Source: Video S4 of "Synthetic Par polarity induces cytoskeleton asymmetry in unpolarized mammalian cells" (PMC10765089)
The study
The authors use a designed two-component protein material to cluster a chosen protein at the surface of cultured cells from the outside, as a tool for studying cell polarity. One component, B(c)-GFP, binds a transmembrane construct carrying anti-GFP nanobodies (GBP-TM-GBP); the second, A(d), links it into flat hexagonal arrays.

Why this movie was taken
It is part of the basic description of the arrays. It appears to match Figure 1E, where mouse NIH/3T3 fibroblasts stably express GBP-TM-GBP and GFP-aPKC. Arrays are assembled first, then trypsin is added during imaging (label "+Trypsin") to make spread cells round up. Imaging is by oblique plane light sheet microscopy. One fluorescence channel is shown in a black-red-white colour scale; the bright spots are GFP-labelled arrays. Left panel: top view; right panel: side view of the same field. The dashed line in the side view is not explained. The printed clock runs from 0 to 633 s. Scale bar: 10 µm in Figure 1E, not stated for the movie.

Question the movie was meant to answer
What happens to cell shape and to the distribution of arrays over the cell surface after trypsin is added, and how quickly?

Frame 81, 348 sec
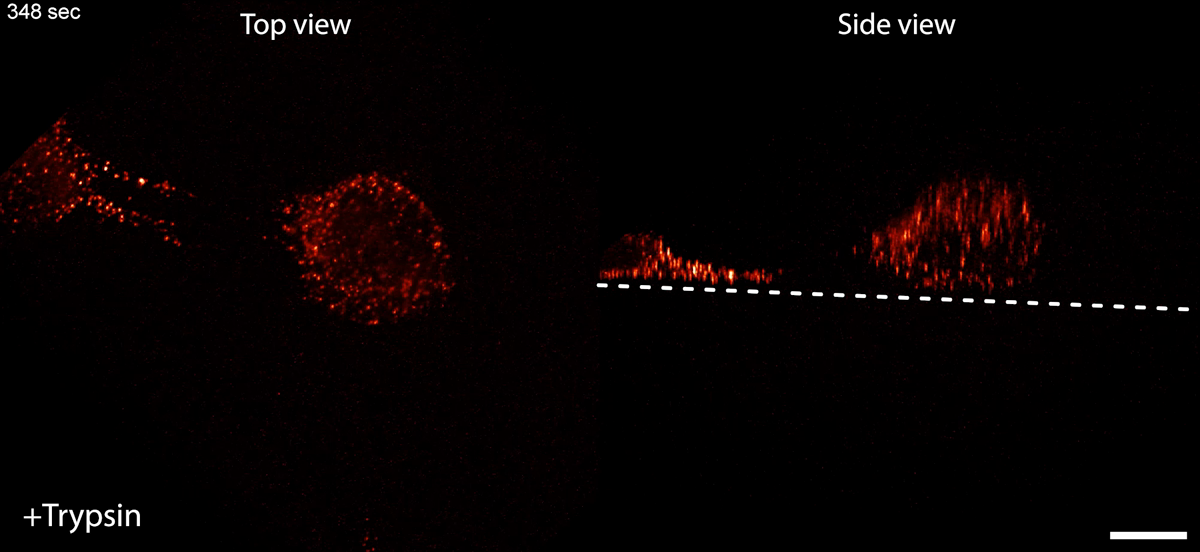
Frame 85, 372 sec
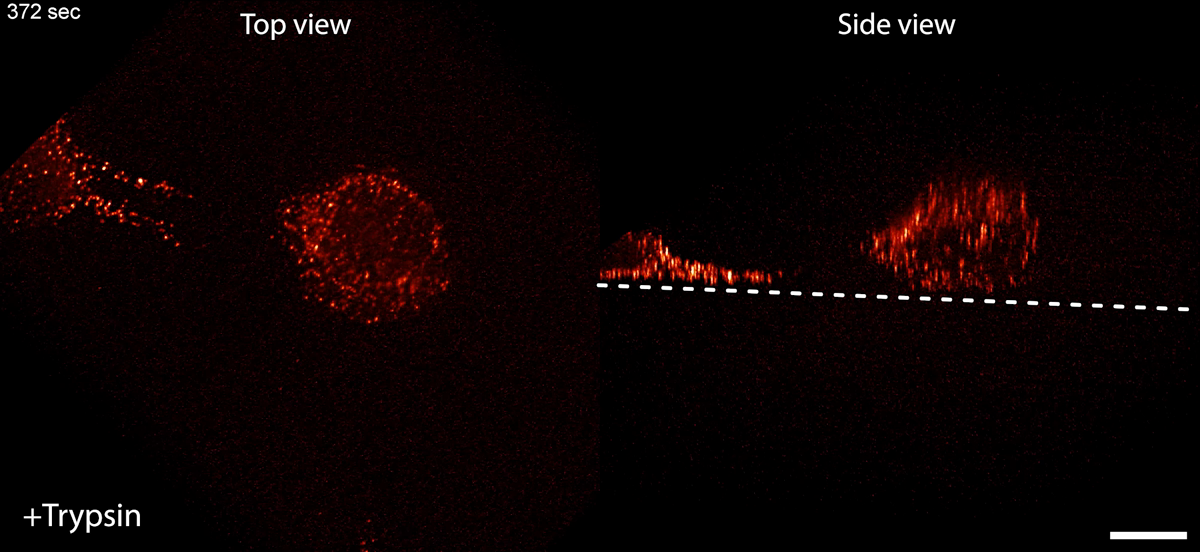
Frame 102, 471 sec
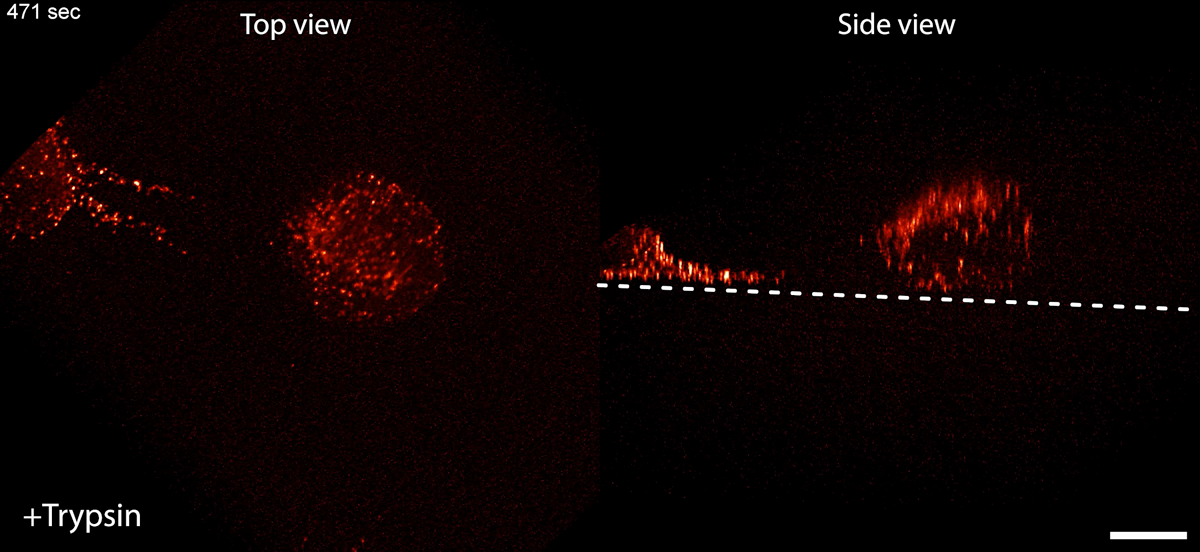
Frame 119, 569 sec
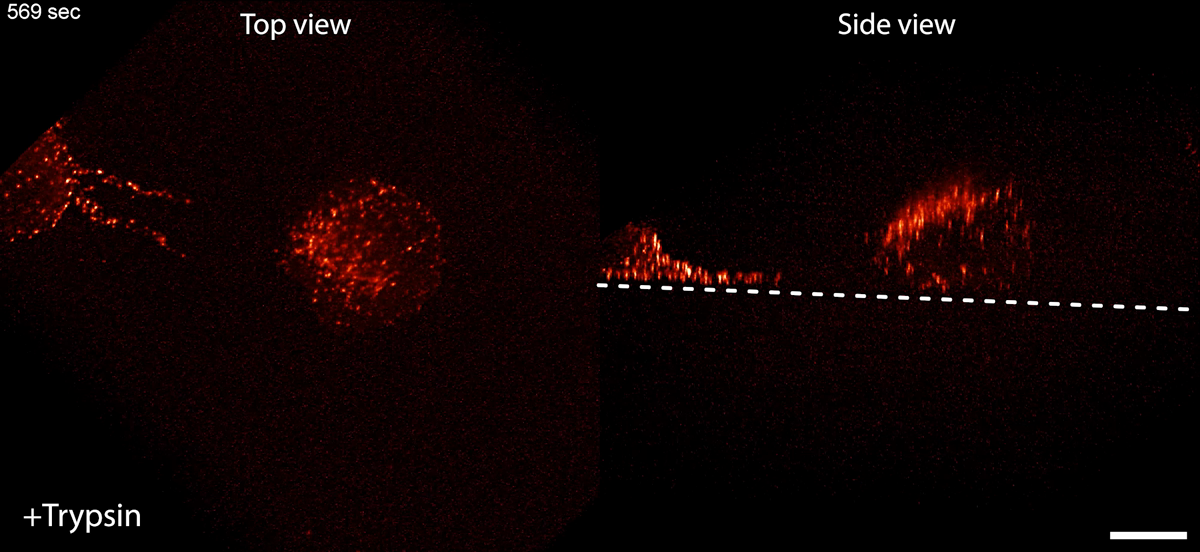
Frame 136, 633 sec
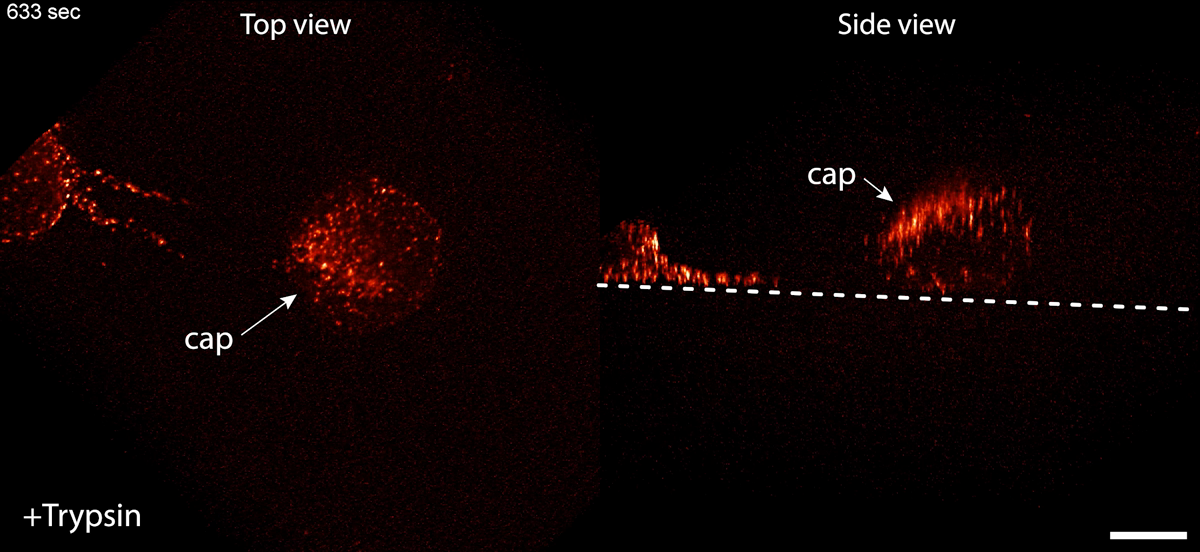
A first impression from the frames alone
Capping in two steps: arrays converge on the top, then the gathering point shifts to one side. Frames: arrays leave the rim and gather over the top (372-471 s), then from about 490-500 s drift to the neighbour-facing side at roughly 0.01-0.02 µm/s (if the bar is 10 µm), on a nearly fixed outline. Established: crosslinked surface proteins can be capped by actin-dependent transport. Inference: a centripetal cortical flow may first be symmetric and then break symmetry, with its centre moving toward the lobe that retracted last. Late adhesion, leftover cortex or a remaining tether there could bias it; one cell cannot exclude chance. Directional diffusion bias and selective proteolysis are weaker alternatives, because neighbouring arrays move together.

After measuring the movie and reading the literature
Surface clusters gather, then shift to one side
In one trypsin-treated fibroblast, protein clusters on the surface first flowed inward from the rims and then moved back towards the side where they had already been more abundant; the change is visible, but whether it is a sharp second step and what drives it are not shown.

When a spread fibroblast is detached with trypsin, designed protein arrays on its surface collect into a cap. The first reader saw two steps: gathering on top, then a shift to one side, read as symmetric flow that later breaks symmetry. One cell in one movie shows this; the three other movies opened contain only finished caps.

What counts against a clear second step comes first. Shuffling time blocks between 410-475 s and 475-550 s gives no significant change in flow (p 0.08-0.30, seven blocks, low power). Tracked arrays have the same leftward speed in both windows, and their turns share no common angle. The cell's outline drifts as well. A gradual change therefore remains possible.

What holds is a change in the balance of movement. Until about 470 s both rims rise and the upper surface converges; afterwards convergence fades and a common direction becomes stronger. Measured against the outline, arrays sit 1.3-1.9 µm left of centre at 320-410 s, 0.9-1.1 µm at 455-505 s, and 1.3-1.8 µm at 555-600 s, in all nine threshold settings. So the visit to the top is an excursion, and the later shift restores an earlier bias. It does not break a symmetric state. The leftward slide of the top also existed before, slowed near 445 s, and peaked near 525 s.

The direction is roughly towards the neighbour: 51° off as measured, about 28° after subtracting outline motion (a check and arithmetic). In 475-550 s rolling is unlikely to be the main cause, since the right rim does not rise and ventral arrays do not counter-move; after 550 s whole-cell motion contributes. Drift in y is not excluded.

The cause is untested. I infer transport by a cortical or membrane flow left by retraction. The speed resembles actin-dependent aPKC flow in fly neuroblasts, but detached Dictyostelium show that surface and cortex can move separately. The paper's suggested affinity for ordered or tense membrane may stabilise the cap.

The source paper shows the start and end of this cell's capping in Fig 1E and says the physics is beyond its scope. I found no flow field or staging in the passages, Fig 1 and Fig S2. Capping by collective flow is a known kind of event. What remains as new is the measured excursion and return in one cell, of modest interest until cap direction is compared with the earlier bias across many cells.

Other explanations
1. One continuous relaxation with no second step. FOR: permutation p 0.08-0.30; unchanged tracked vx; leftward top motion already present at 365-405 s. AGAINST: centroid dip and return; fading divergence. About 35%, and compatible with the flow explanation.
2. Rolling or whole-cell motion. FOR: outline moves 5-6 nm/s, rigid model fits better in 550-630 s (R2 0.61 v 0.55), curl appears, ventral arrays descend. AGAINST for 475-550 s: right rim does not rise, ventral arrays do not counter-move, convergence plus translation fits better (0.70 v 0.61). The centroid return is measured against the outline. About 15% as main cause; certainly contributes.
3. Stage drift: x and z excluded at this size by basal arrays; y not. About 3% as main cause.
4. Affinity for ordered/tense membrane (paper, Fig S2J-L). May hold the cap; does not alone explain parallel motion. About 15%.
5. Selective proteolysis: cannot explain tracked displacement; may change the centroid. About 5%.
6. Unseen membrane tether to the neighbour: none visible at gain 3-4, but an array-free tether would be dark. About 10%.
7. Spontaneous symmetry breaking from a symmetric state: against it, bias is present beforehand. About 10%.

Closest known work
Nearest opened: PMC10765089 (source): same cell and cap, without kinetics. Left as new: the measured fading of inward flow and the centroid's dip and return in this one cell.
PMC6524966 (opened, passages): aPKC patches flow at 0.02±0.01 µm/s into an apical cap in about 4 min, actin-dependent; same kind and speed; native polarity in mitosis.
PMC4328143 (opened, passages): stochastic polarisation with retrograde cortical flow; differs in cell type, no surface arrays.
PMC12849310 (opened, passages): detached Dictyostelium have cortical flow while surface beads and membrane do not move; speaks against equating surface with cortex.
PMC7617542 (opened, passages): protocol for the same mitotic caps.
Abstracts only, not opened: PMC10238861 (advection of PAR proteins), PMC3996625 and PMC7349012 (reconstituted cortices).
Classical receptor capping: established knowledge; no paper on it opened.

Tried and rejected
Raw intensity centroid: affected by dashed line and lobe; replaced by offset from a diffuse outline. Tail residue as drift marker: correlation too low. Exact convergence point: poorly determined. Shared turn of single arrays: not found. A sharp step at 475 s: not significant. My earlier statement that the flow is about 45° off the lobe: raw 51°, about 28° after outline motion, so weakened. Literature searches found no direct match for cap direction against the last lobe; older work may lie outside the open set.

